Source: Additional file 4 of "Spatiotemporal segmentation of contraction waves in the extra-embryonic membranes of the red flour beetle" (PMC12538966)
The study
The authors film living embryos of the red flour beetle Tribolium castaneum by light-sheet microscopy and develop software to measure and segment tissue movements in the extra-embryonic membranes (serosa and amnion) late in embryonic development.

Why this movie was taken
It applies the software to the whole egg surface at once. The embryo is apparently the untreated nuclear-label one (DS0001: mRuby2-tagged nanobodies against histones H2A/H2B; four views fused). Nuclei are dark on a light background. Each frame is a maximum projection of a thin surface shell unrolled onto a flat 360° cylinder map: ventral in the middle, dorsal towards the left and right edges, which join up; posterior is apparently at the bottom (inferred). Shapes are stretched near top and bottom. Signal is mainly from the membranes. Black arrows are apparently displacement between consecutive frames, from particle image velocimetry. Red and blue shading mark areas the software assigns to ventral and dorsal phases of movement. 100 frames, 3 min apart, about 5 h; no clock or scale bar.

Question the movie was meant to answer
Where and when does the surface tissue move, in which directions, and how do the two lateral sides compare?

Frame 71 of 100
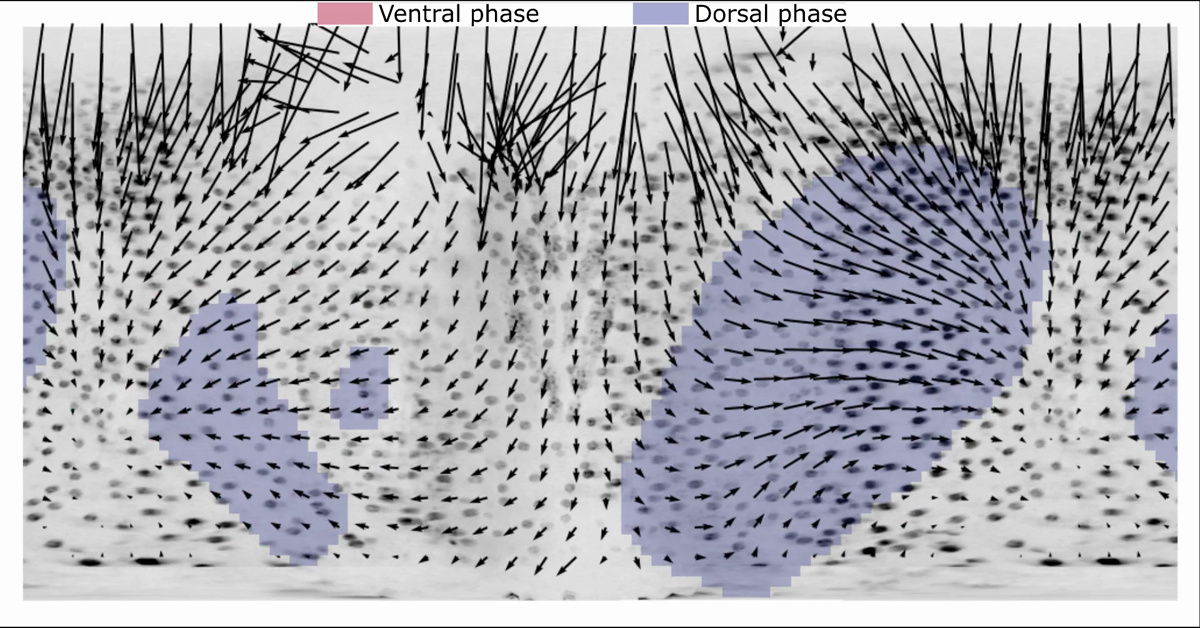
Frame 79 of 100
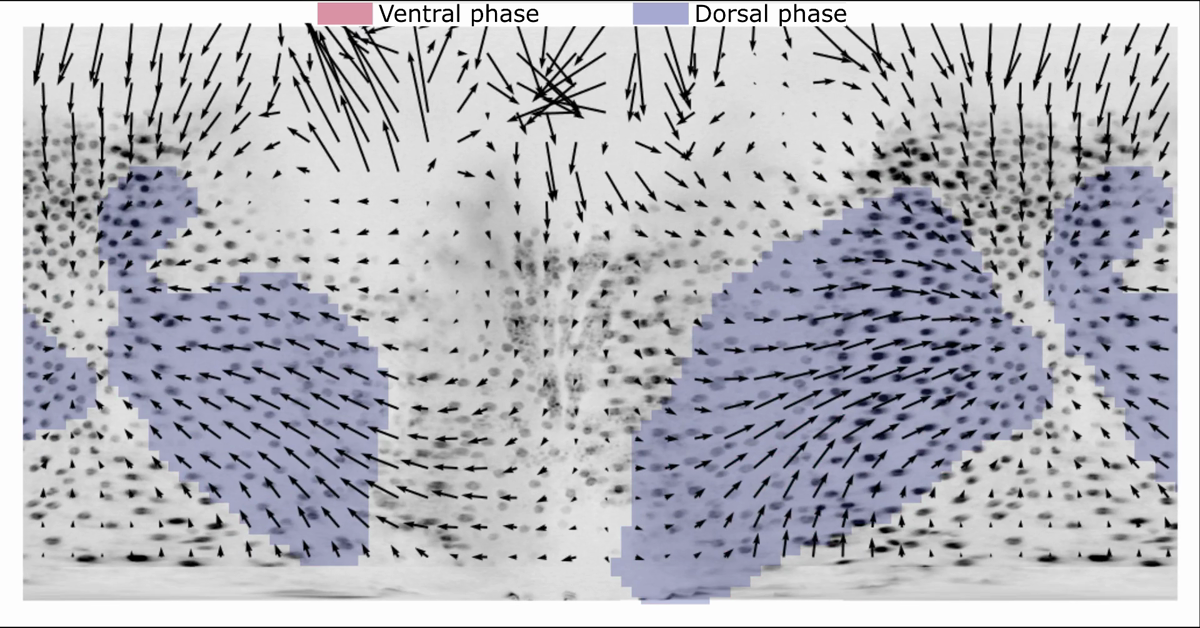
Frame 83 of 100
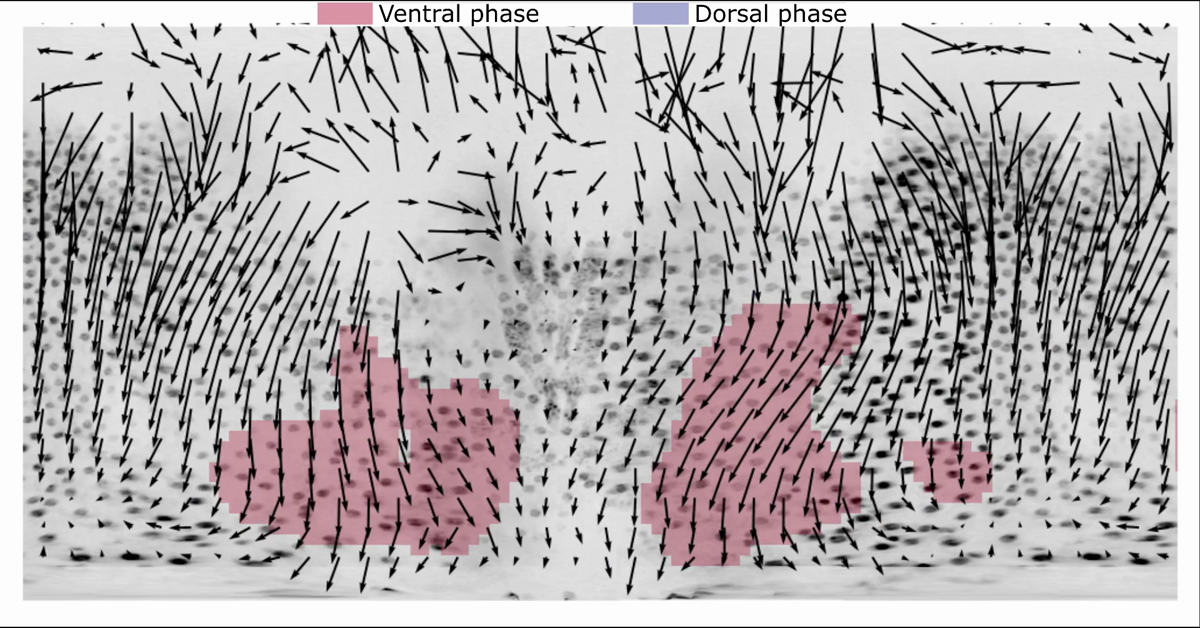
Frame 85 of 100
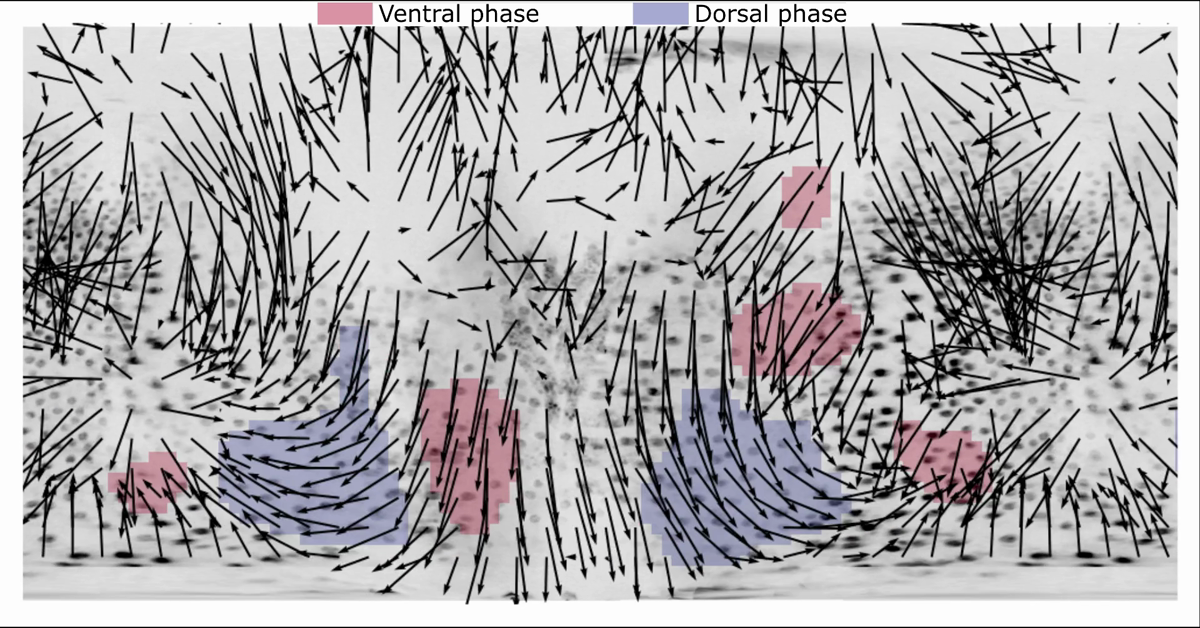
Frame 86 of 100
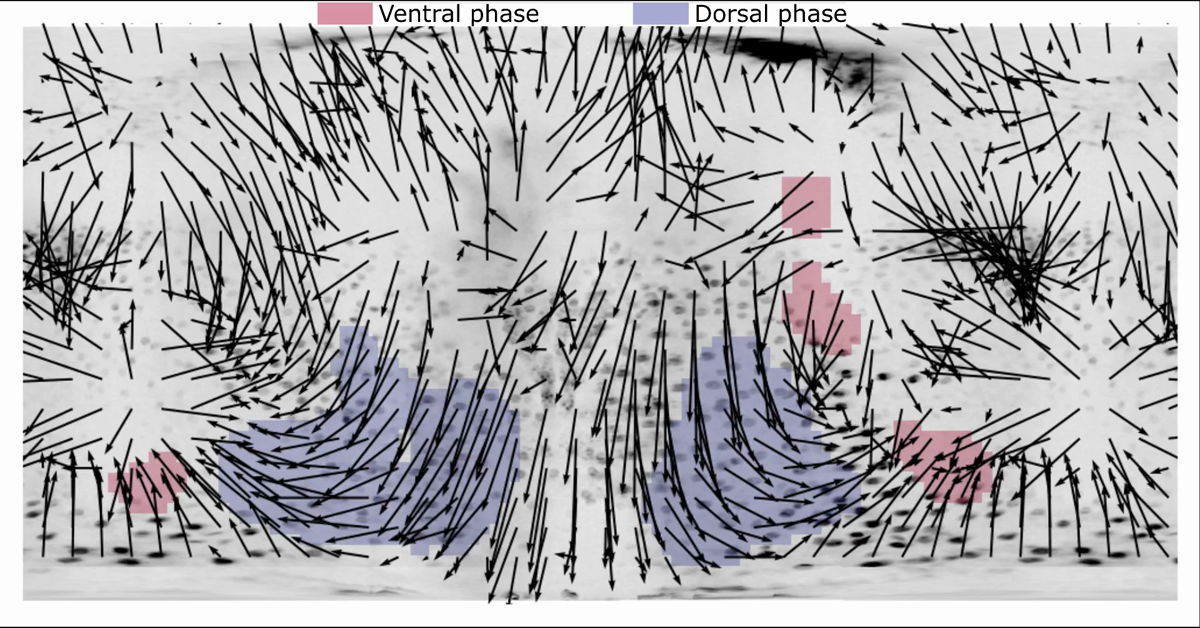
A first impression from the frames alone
Pulses persist after probable rupture while the anterior end is drawn back in steps without recovery. Frames: after anterior nuclei leave the shell at 71, the flanks still alternate (ventral 77, dorsal 79-80, ventral 83), yet the nuclei-poor anterior area does not refill until 86. Inference: the pulse may not need a sealed sheet, and each stroke could ratchet the membranes along the head. The tear is not visible, so part of this interval could still precede opening.

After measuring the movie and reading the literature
Beetle egg contents shrink stepwise before membranes tear
In the one beetle embryo filmed, the front of the still-covered head and its membranes pulled about 37 µm back from the front of the egg in two unrecovered jumps in the 42 minutes before the membranes visibly opened, but only two of five earlier pulses went with a jump, so a pulse-driven ratchet is not shown.

Stated first: only one embryo is available, a leak test and a membrane marker are not, and the test for coupling between pulses and tip movement came out non-significant.

The first reader saw the front of the unrolled egg map empty at frame 71 and stay empty until 86 while the flanks kept pulsing, and took this as probable rupture with pulses in an open sheet. The pattern is real. The timing of rupture is probably wrong.

In the same embryo's raw projections (Additional file 1), the front tip holds still through frame 71, drops 20 px in three frames, creeps, drops 8 px at 77-79, creeps to a total of 36 px (about 37 µm), and returns only after 85. Neither of the two jumps is recovered. The posterior end stays put while the head moves 26 px and the abdomen 9 px, so the embryo shortens from the front.

At the frames viewed the head is still outlined by membrane nuclei. Material first pokes out at frame 85 and the head springs forward at 86-87. The authors place rupture at 04:06, frame 85; their figures mark it slightly earlier, but still well after 71. The big empty band is what a thin surface shell shows once tissue leaves it (inference).

Do pulses drive the jumps? Only two of five pre-rupture strokes go with one. The first jump trails its stroke by three to four frames, the second by about one; correlation with flank speed is r = 0.20, p = 0.09. In favour, membrane patches at the front and back of the egg moved about 50 px backwards over 72-85, twice as far as the head, with little return after strokes. So membranes may be pulled along the head, as the first reader suggested; this is a coarse measure.

Waves after rupture are in the paper: one here, four to five in a membrane-labelled embryo. The pre-rupture retreat is not discussed in the passages read, although Fig. 1C plots part of it as sporadic velocity peaks. The nearest other paper infers that a contracting serosa pulled the head off the anterior pole in an abnormal embryo (PMC4786423). What is left as new is the stepwise retreat and spring-back in an untreated embryo.

My best reading, untested, is that membrane tension compresses the covered embryo and opening releases it. A small leak remains the main rival: apparent volume falls about 9%, a weak measure, and a bump appears at the antero-ventral edge from 77-78.

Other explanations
(a) Full rupture at about 71 with pulses in an open sheet. Against: head covered until 84 at frames viewed; authors' rupture time. 0.07.
(b) Small unseen leak from 71, main opening at 82-85. For: apparent volume drop, sudden onset, bump at 77-78. Against: no hole seen. 0.2; compatible with the retreat.
(c) Drift or stage movement. Against: 26/9/2 px gradient, fixed posterior. 0.02.
(d) Map artefact as sole cause. Against: present in raw projections. 0.03; but the map makes an approximately 6% shortening look like a large empty band.
(e) Stroke-driven ratchet. For: jumps during or after the last two pre-rupture strokes; antero-dorsal membrane moves back around strokes with little return. Against: 3 of 5 strokes without a tip jump, unequal lags, jump 1 in the dorsal phase, no significant correlation. 0.3.
(f) Embryo's own muscles. Not excluded; twitching is reported about 7.6 h after rupture (PMC4117572). 0.07.

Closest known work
PMC12538966 (source, opened): same embryo; waves before and after rupture reported; tip retreat visible and partly plotted, not interpreted.
PMC4786423 (opened, passages), nearest other paper: rupture starts in an anterior-ventral amnion cap; in an abnormal embryo whose serosa contracts until it tears ectopically, they infer that the serosa pulls the amnion and displaces the head from the anterior pole. The passages read do not name that genotype. Same: membrane contraction moving the head off the pole. Left as new: stepwise retreat in an untreated embryo before normal rupture, with spring-back on opening.
PMC3828757 (opened, passages): rupture under the head, then serosal contraction; pulsatile progression during dorsal closure, after rupture.
PMC4117572 (opened, passages): staging of rupture and twitching; no such retreat in passages read.
PMC11274815, PMC9574626, PMC7645651: listings only, not opened.

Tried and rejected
Tip step against flank speed or posterior flank motion: no significant coupling. Dark-pixel fraction in the map's anterior band failed because arrows dominate it. Volume at the higher threshold failed, and the low-threshold volume drifts early. First posterior edge was truncated by my mask at row 587, redone in a check. Map arrows at 69-70 lead the loss of nuclei by about two frames, so their timing was not used. My earlier draft claimed that membranes did not slide along the head; the antero-dorsal displacement (about 50 px against 24 px for the head) and the tip (36 px) speak against that, and the claim is withdrawn.

